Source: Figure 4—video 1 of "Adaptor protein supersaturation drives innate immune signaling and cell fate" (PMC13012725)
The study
The authors examine how death fold domain proteins assemble during immune signalling, using yeast assays and human cell lines. Here they control the pyrin domain of AIM2, an inflammasome receptor that normally senses double-stranded DNA, with light instead of its ligand.

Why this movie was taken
Cells, which the related figure identifies as human THP-1 monocytes, express opto-AIM2, the wild-type AIM2 pyrin domain fused to the far-red protein miRFP670nano and the blue-light-responsive module Cry2. They received one 10 s blue light (488 nm) exposure; whether the first frame is just before or just after it is not stated. A companion movie uses an F27G mutant. Left: opto-AIM2 (grey). Middle: Sytox Orange (magenta), a nucleic acid dye that is kept out of cells with an intact plasma membrane. Right: bright field. Confocal time-lapse; printed clock 0.0 to 29.5 min, apparently one image every 0.5 min. Scale bar 10 µm.

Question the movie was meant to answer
After a brief light exposure, what happens over time to the distribution of opto-AIM2, to the Sytox Orange signal and to the appearance of the cells?

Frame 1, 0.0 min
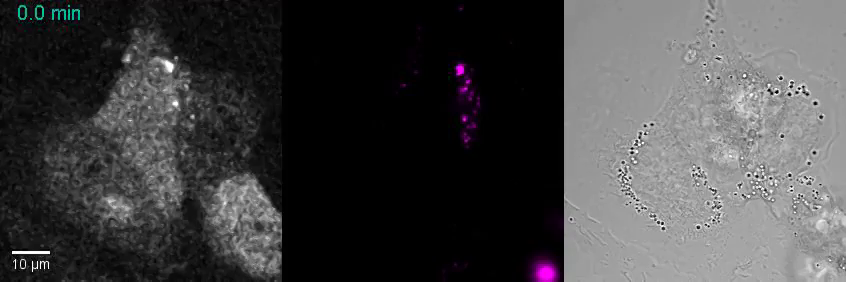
These human THP-1 monocytes carry a light-controlled trigger for inflammasome signalling. AIM2 normally binds stray cytosolic DNA through its HIN domain, which brings its pyrin domains together. They template polymerisation of the adaptor ASC, which activates caspase-1; in known pyroptosis, cleaved gasdermin D then perforates the plasma membrane. Here opto-AIM2 replaces DNA sensing with Cry2, which clusters in blue light and lets go in the dark: in a related design, light-made CARD9 clusters had dispersed by about 20 min [PMC9342958]. A 10 s pulse therefore asks whether brief clustering can seed an assembly that persists and kills the cell.

Opto-AIM2 is still mostly dispersed. It is strong in a tall tapering cell and in the lower cell, less than half as strong in the flat left cell that the tall one overlaps, and faintest in the right-hand neighbour, so expression probably differs between cells. A few bright puncta already sit near the upper part of the tall cell; they could be early clusters, pre-existing aggregates or vesicles. The upper cells look flat and spread, with dark granules, probably lipid droplets, and their nuclei exclude Sytox Orange, so their membranes are probably intact. The small Sytox spots between the tall and right-hand cells are more likely endocytosed dye or nucleic acid debris than permeabilised nuclei. The intense Sytox body beside the lower cell probably marks already dead material.

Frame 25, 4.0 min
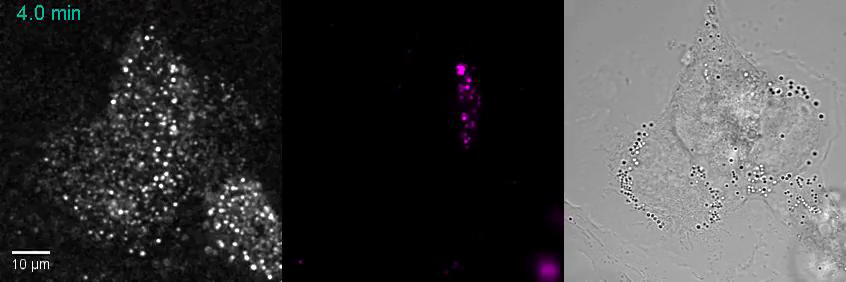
Opto-AIM2 switches from dispersed to clustered throughout all four cells. The brightly expressing lower cell turns grainy by 0.5 min, the tall and left cells are studded by 1.0 min, and the faint right-hand neighbour makes only weaker spots. Cry2 clusters bring pyrin domains together, and cells with more protein make brighter clusters here, but expression does not set the pace alone: in the companion F27G movie the brightest cell lags. Clustering is essentially complete by about 1.5 min. After that the puncta hardly brighten and their number falls by about a fifth, yet the haze between them keeps thinning. The lost haze does not reappear in visible puncta, so it may be entering polymers too small to resolve, bleaching, or leaving the focal plane. F27G haze levels off by about 2 min, so continued pyrin assembly is plausible but not shown. Many sites form at once, unlike the single ASC speck typical of inflammasomes; ASC is not labelled here.

Four minutes is too soon to separate self-sustaining pyrin polymers from Cry2 clusters yet to relax: F27G, which cannot nucleate ASC pyrin filaments [PMC4646227], clusters just as readily in the companion movie. Nuclei still exclude Sytox, so permeabilisation has not followed. By 4 min the tall cell's margin looks sharper and rounder, possibly early shape change or a focus shift.

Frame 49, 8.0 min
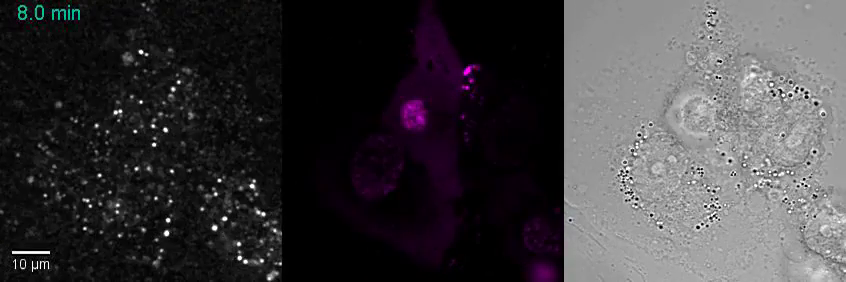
The cells begin to die: the tall cell's plasma membrane becomes permeable about 5 min after the start, within five minutes of opto-AIM2 clustering. Sytox Orange barely tints its cytoplasm at 5.0 to 5.5 min (probably by binding RNA), as small blebs appear on its margin, then loads its nucleus from 6.0 min, strongly by 8.0 min. That nucleus shrinks to about half its area between 6.0 and 7.0 min, which fits the rounding and condensation of nuclei as pyroptotic macrophages turn Sytox-positive [PMC6294780]. The left and lower cells follow from about 6.5 min and are still weakly stained at 8.0 min. The right-hand neighbour then shows only a trace of dye, though its nucleus becomes conspicuous in bright field at about 6.0 min. Nuclei and nucleoli stand out as cell edges fade, consistent with pyroptotic swelling and flattening. Gasdermin D pores, about 21 nm wide [PMC8748731], would pass this dye easily, so its gradual rise more likely reflects few open pores and slow binding; gasdermin is unlabelled. Light damage alone is unlikely, because F27G cells in the companion movie exclude Sytox over these minutes.

Opto-AIM2 haze and dim puncta keep fading, leaving sparser bright ones. The haze was already thinning before dye entered and shows no sudden drop when it does, so leakage of soluble protein can be only part of the loss; bleaching, focus changes and some Cry2 relaxation may add to it.

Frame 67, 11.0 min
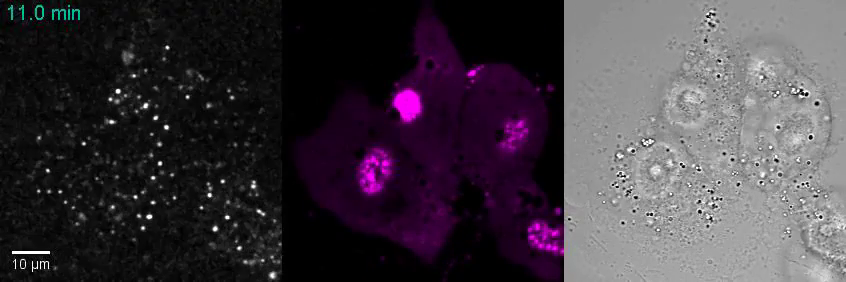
Permeabilisation now reaches every main cell in view, and it is staggered. The right-hand neighbour, whose opto-AIM2 was faintest, is last: a trace of dye at about 8.0 min outlines its nucleus by 8.5 min and fills its cytoplasm by 9.5 min. Its late failure fits a weaker trigger, but the brightest-expressing lower cell was not first, so dose alone does not set the timing. The Sytox spots along its border with the tall cell, present from the start, fade from about 8.0 min and are mostly gone by 10 min, just as this cell leaks. They were probably dye-loaded endosomes or lysosomes that broke or lost dye, although a focus shift is possible.

The nuclei also remodel. Between about 9.5 and 11 min the left nucleus loses about 40% of its area and the right-hand one more than half, and their chromatin gathers into bright clumps, as in known pyroptosis [PMC6294780]. The tall cell's already compact nucleus becomes uniformly intense because its signal saturates. The right-hand neighbour meanwhile gains a smooth, rounded margin and its granules scatter, consistent with swelling and a failing cytoskeleton.

Opto-AIM2 puncta persist in these leaky cells, so they are not freely soluble protein. Survival to 11 min does not yet show self-sustaining assembly: about a quarter of the F27G clusters also remain at this time in the companion movie.

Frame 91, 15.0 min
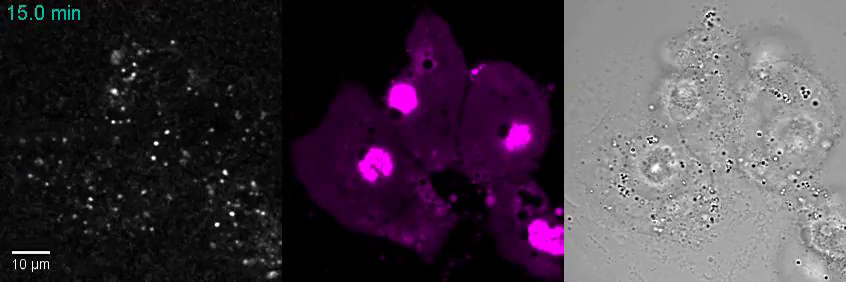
The dead cells are now remodelling inside rather than failing anew. Nuclear shrinkage finishes at about 12 min, and the separate chromatin clumps in the left, right-hand and lower nuclei then brighten and merge by 15 min into compact, Sytox-filled masses, the right-hand cell finishing last, as it was last to leak. From about 13 min these bright areas grow slightly, so continued dye binding and display saturation probably account for much of the merging, with no need for further compaction. Each nucleus stays in one piece and the cell bodies stay broad, which fits lytic death better than classic apoptosis with its shrinkage and nuclear fragmentation.

Cytoplasmic Sytox rises modestly, while pale, blurred domes grow above the upper cells in bright field, probably membrane ballooning under osmotic swelling. Dye-positive vesicles gather around the widening gap between the cells, possibly blebs or shed cytoplasm.

Opto-AIM2 puncta become fewer, but the survivors stay about as bright on average, and roughly half of the bright ones hold their place from one image to the next. Drift out of focus, bleaching or loss could each explain the thinning. F27G clusters in the companion movie are about as numerous by 15 min but have dimmed by about a third, a first hint that the wild-type assemblies are more stable.

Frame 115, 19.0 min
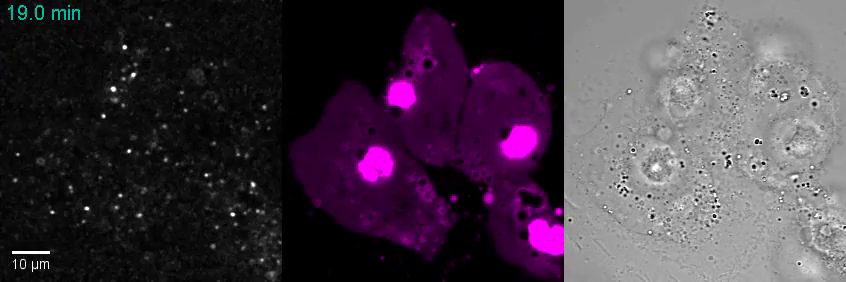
The cells are now leaky remnants, and most of the remaining change is slow dye binding and passive disintegration. The right-hand nucleus, last to leak, changes most: its ragged Sytox mass fills out into a larger, smooth bean shape, mostly by 17 min and slowly after. The notch in the left nucleus also closes. Sytox probably keeps reaching less accessible chromatin until dimmer regions saturate the display, since in bright field the right-hand nucleus already looked larger than its early Sytox mass, although some nuclear swelling or chromatin loosening is possible.

The left and tall cells separate further as the dark cleft between them lengthens, probably through passive retraction and lost adhesion. Dye-excluding vacuoles with stained rims become more obvious near the gap and in the tall cell, consistent with swollen organelles or membrane vesicles. The cell bodies remain broad.

Opto-AIM2 puncta are sparser, but about two-thirds of the bright ones now hold their place between images, and part of the assembly outlasts membrane failure by over ten minutes. The companion movie gives this weight: by 19 min only about a tenth of the F27G clusters remain, faintly, and diffuse signal fills those cells, whereas roughly a fifth to a quarter of the wild-type puncta persist at full brightness. That favours pyrin-dependent stability over slow Cry2 release, with one field for each.

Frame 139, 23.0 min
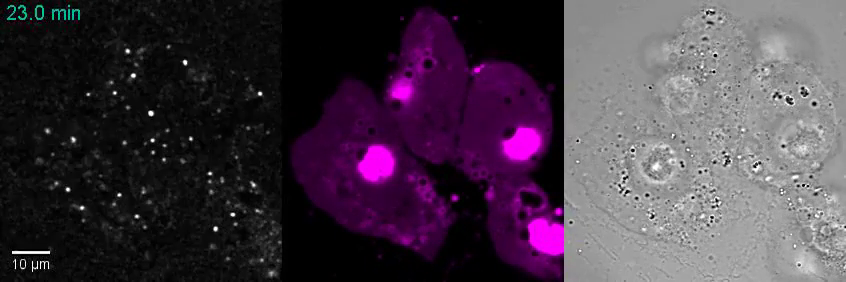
The corpses are now largely static, except for the tall cell's nucleus, the first to take up dye. From about 21.5 min its Sytox-filled area shrinks, and by 23 min only a small, blurred bright core remains, while the other nuclei stay intense. General bleaching or dye loss therefore cannot explain it. In bright field its outline keeps roughly its size but turns paler and smoother, so the nucleus probably has not collapsed. It may be lifting out of the confocal plane as the remnant swells, or its chromatin may be loosening or losing DNA. No spreading plume of dye is visible, so I favour the shift in depth.

The right-hand nucleus keeps its bean shape because a dye-excluding vacuole or droplet sits in its notch and probably indents it.

Opto-AIM2 puncta no longer decline clearly: many remain, some near the tall cell's nucleus in nearly fixed positions, others mobile. Earlier thinning was thus probably partly focus, and the assemblies look durable some 17 min after permeabilisation began.

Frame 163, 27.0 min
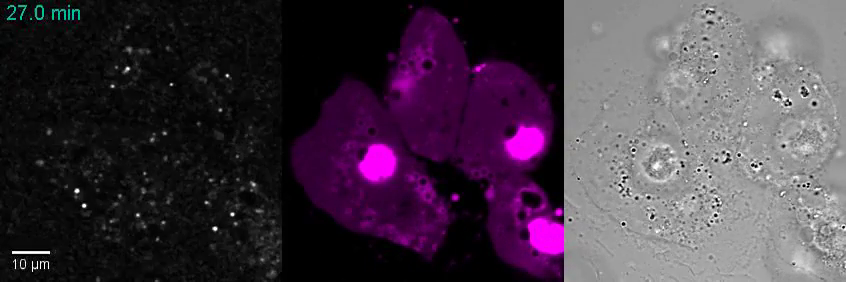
The tall cell's nucleus finishes losing its Sytox signal while the other corpses barely change. Its remaining bright core shrinks and dims steadily between 23 and about 25 min, leaving only a faint haze by 27 min. The dye-excluding vacuole just below it slides about 2.5 µm toward the cell's tapering tip over the interval, and the last of the nuclear signal shifts the same way. The vacuole also loses contrast from about 25 to 26.5 min, after most of the nuclear signal has gone, whereas vacuoles farther away stay sharp and still, and cytoplasmic dye holds steady. Such a local, shared movement favours this part of the remnant tilting or lifting out of the confocal plane over release of DNA, and still no plume appears. In bright field the nuclear outline becomes harder to see, so loosening or loss of chromatin is not excluded.

The other nuclei remain intensely stained, and the right-hand one is still indented by its vacuole, as expected of inert remnants.

Bright opto-AIM2 puncta look somewhat sparser by 27 min, and many flicker in brightness. More than half of the bright ones still keep their place between images, most steadily one in the lower cell, and a small group persists near the tall cell's nucleus, so many assemblies are probably anchored to insoluble cell remains.

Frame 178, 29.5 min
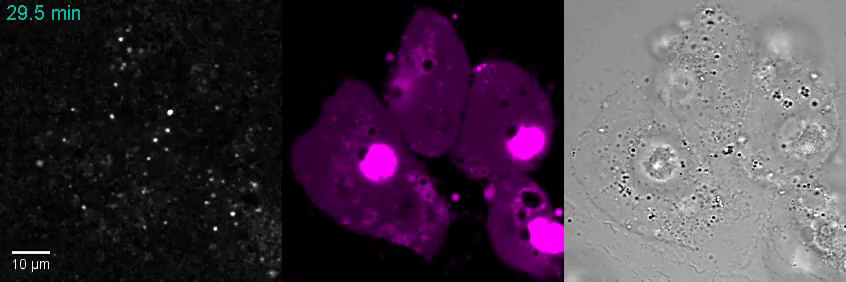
The corpses have reached a nearly inert end state: the left, right-hand and lower nuclei keep their Sytox and shape, and cytoplasmic staining is almost steady. The vacuole below the tall cell's nucleus regains part of its contrast between 27 and 29.5 min, which supports a depth shift there. The nucleus does not brighten with it, though, so some loss or loosening of its chromatin remains possible.

Opto-AIM2 assemblies still persist. The bright punctum in the lower cell stays fixed, the group near the tall cell's nucleus holds its place while its brightness flickers, and about two dozen sites have held a punctum in most images of the last ten minutes. Other puncta appear and vanish from image to image. The mobile ones probably diffuse through diluted cytoplasm or in and out of focus, whereas the fixed ones are caught on insoluble remains.

Overall, a 10 s pulse is followed by clustering within about a minute, leakage from about 5 min, and puncta lasting to 29.5 min. In the companion movie F27G clusters form as readily but disperse, and all but one Sytox-stained body late in the movie stay dye-free. This supports pyrin-driven death over light damage or Cry2 clustering alone; without ASC or gasdermin labels, the steps between remain inferred.

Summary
Opto-AIM2 replaces DNA sensing with light: Cry2 clustering brings pyrin domains together, which in known inflammasomes template ASC polymers, activate caspase-1 and open gasdermin D pores. Here opto-AIM2 is mostly diffuse at 0.0 min, then gathers into many puncta within about a minute; by 1.5 min these reach full number and near-full brightness, while the haze between them goes on thinning. Plasma membranes then fail cell by cell. Sytox Orange enters the tall cell at 5.0 to 5.5 min, the left and lower cells from about 6.5 min, and the right-hand cell from about 8.0 min, filling it by about 9.5 min. The tall, left and right-hand nuclei shrink by roughly half or more within a few minutes of leaking and all main nuclei are intensely stained by 15 min, while granules scatter and pale domes, probably membrane balloons, appear. The cell bodies stay broad and the nuclei unfragmented, which fits lytic death. After about 19 min the remnants are nearly inert, except that the tall cell's nucleus loses its Sytox signal from 21.5 min. Some bright puncta last to 29.5 min, when the F27G clusters of the companion movie have almost gone, which suggests self-sustaining pyrin assemblies.

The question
The movie answers the descriptive question clearly. Opto-AIM2 goes from diffuse (0.0 min) to punctate (0.5 to 1.5 min), and sparser puncta remain at 29.5 min, many at fixed sites. Sytox Orange is excluded from the nuclei at first, enters from 5.0 to 5.5 min, and marks every main cell by 11 min. Bright field shows conspicuous nuclei, fading edges and scattered granules by 6 to 15 min, then little change. Clustering therefore precedes permeabilisation by four to five minutes. Cause is only partly supported by this movie: ASC, caspase-1 and gasdermin D are unlabelled, and only about four cells are seen. The companion movie helps: F27G, which cannot nucleate ASC pyrin filaments [PMC4646227], clusters as readily, but its clusters disperse over about 20 min and its cells stay Sytox-negative apart from one late-stained body. Light damage or Cry2 clustering alone is therefore unlikely to explain the deaths.

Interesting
1. Neighbouring cells leak minutes apart, and the order does not simply follow opto-AIM2 level: the faintest cell leaks last, but the brightest is not first. ASC, caspase-1 or gasdermin levels, or membrane repair, may set the delay. The stagger is clear but the cells are few. Test: correlate opto-AIM2 level with leak time in many cells, with and without ESCRT-III inhibition.

2. Each cell forms many small puncta rather than one dominant speck, and its haze thins before any dye enters without the puncta gaining signal. Light may nucleate many sites at once, and perhaps one of them recruits ASC, while the missing haze may be in polymers too small to see, bleached or out of focus. The puncta are clear; their composition is unknown. Test: co-image tagged ASC, and photobleach the mobile and fixed puncta.

3. The first nucleus to stain loses Sytox from 21.5 to 27 min while the others stay bright. It and a nearby vacuole shift together toward the cell's tip, so tilting or lifting out of focus is likely, but the vacuole partly sharpens again by 29.5 min without the nucleus brightening, so chromatin loosening or loss is possible. Confidence is low. Test: z-stacks with a histone label.

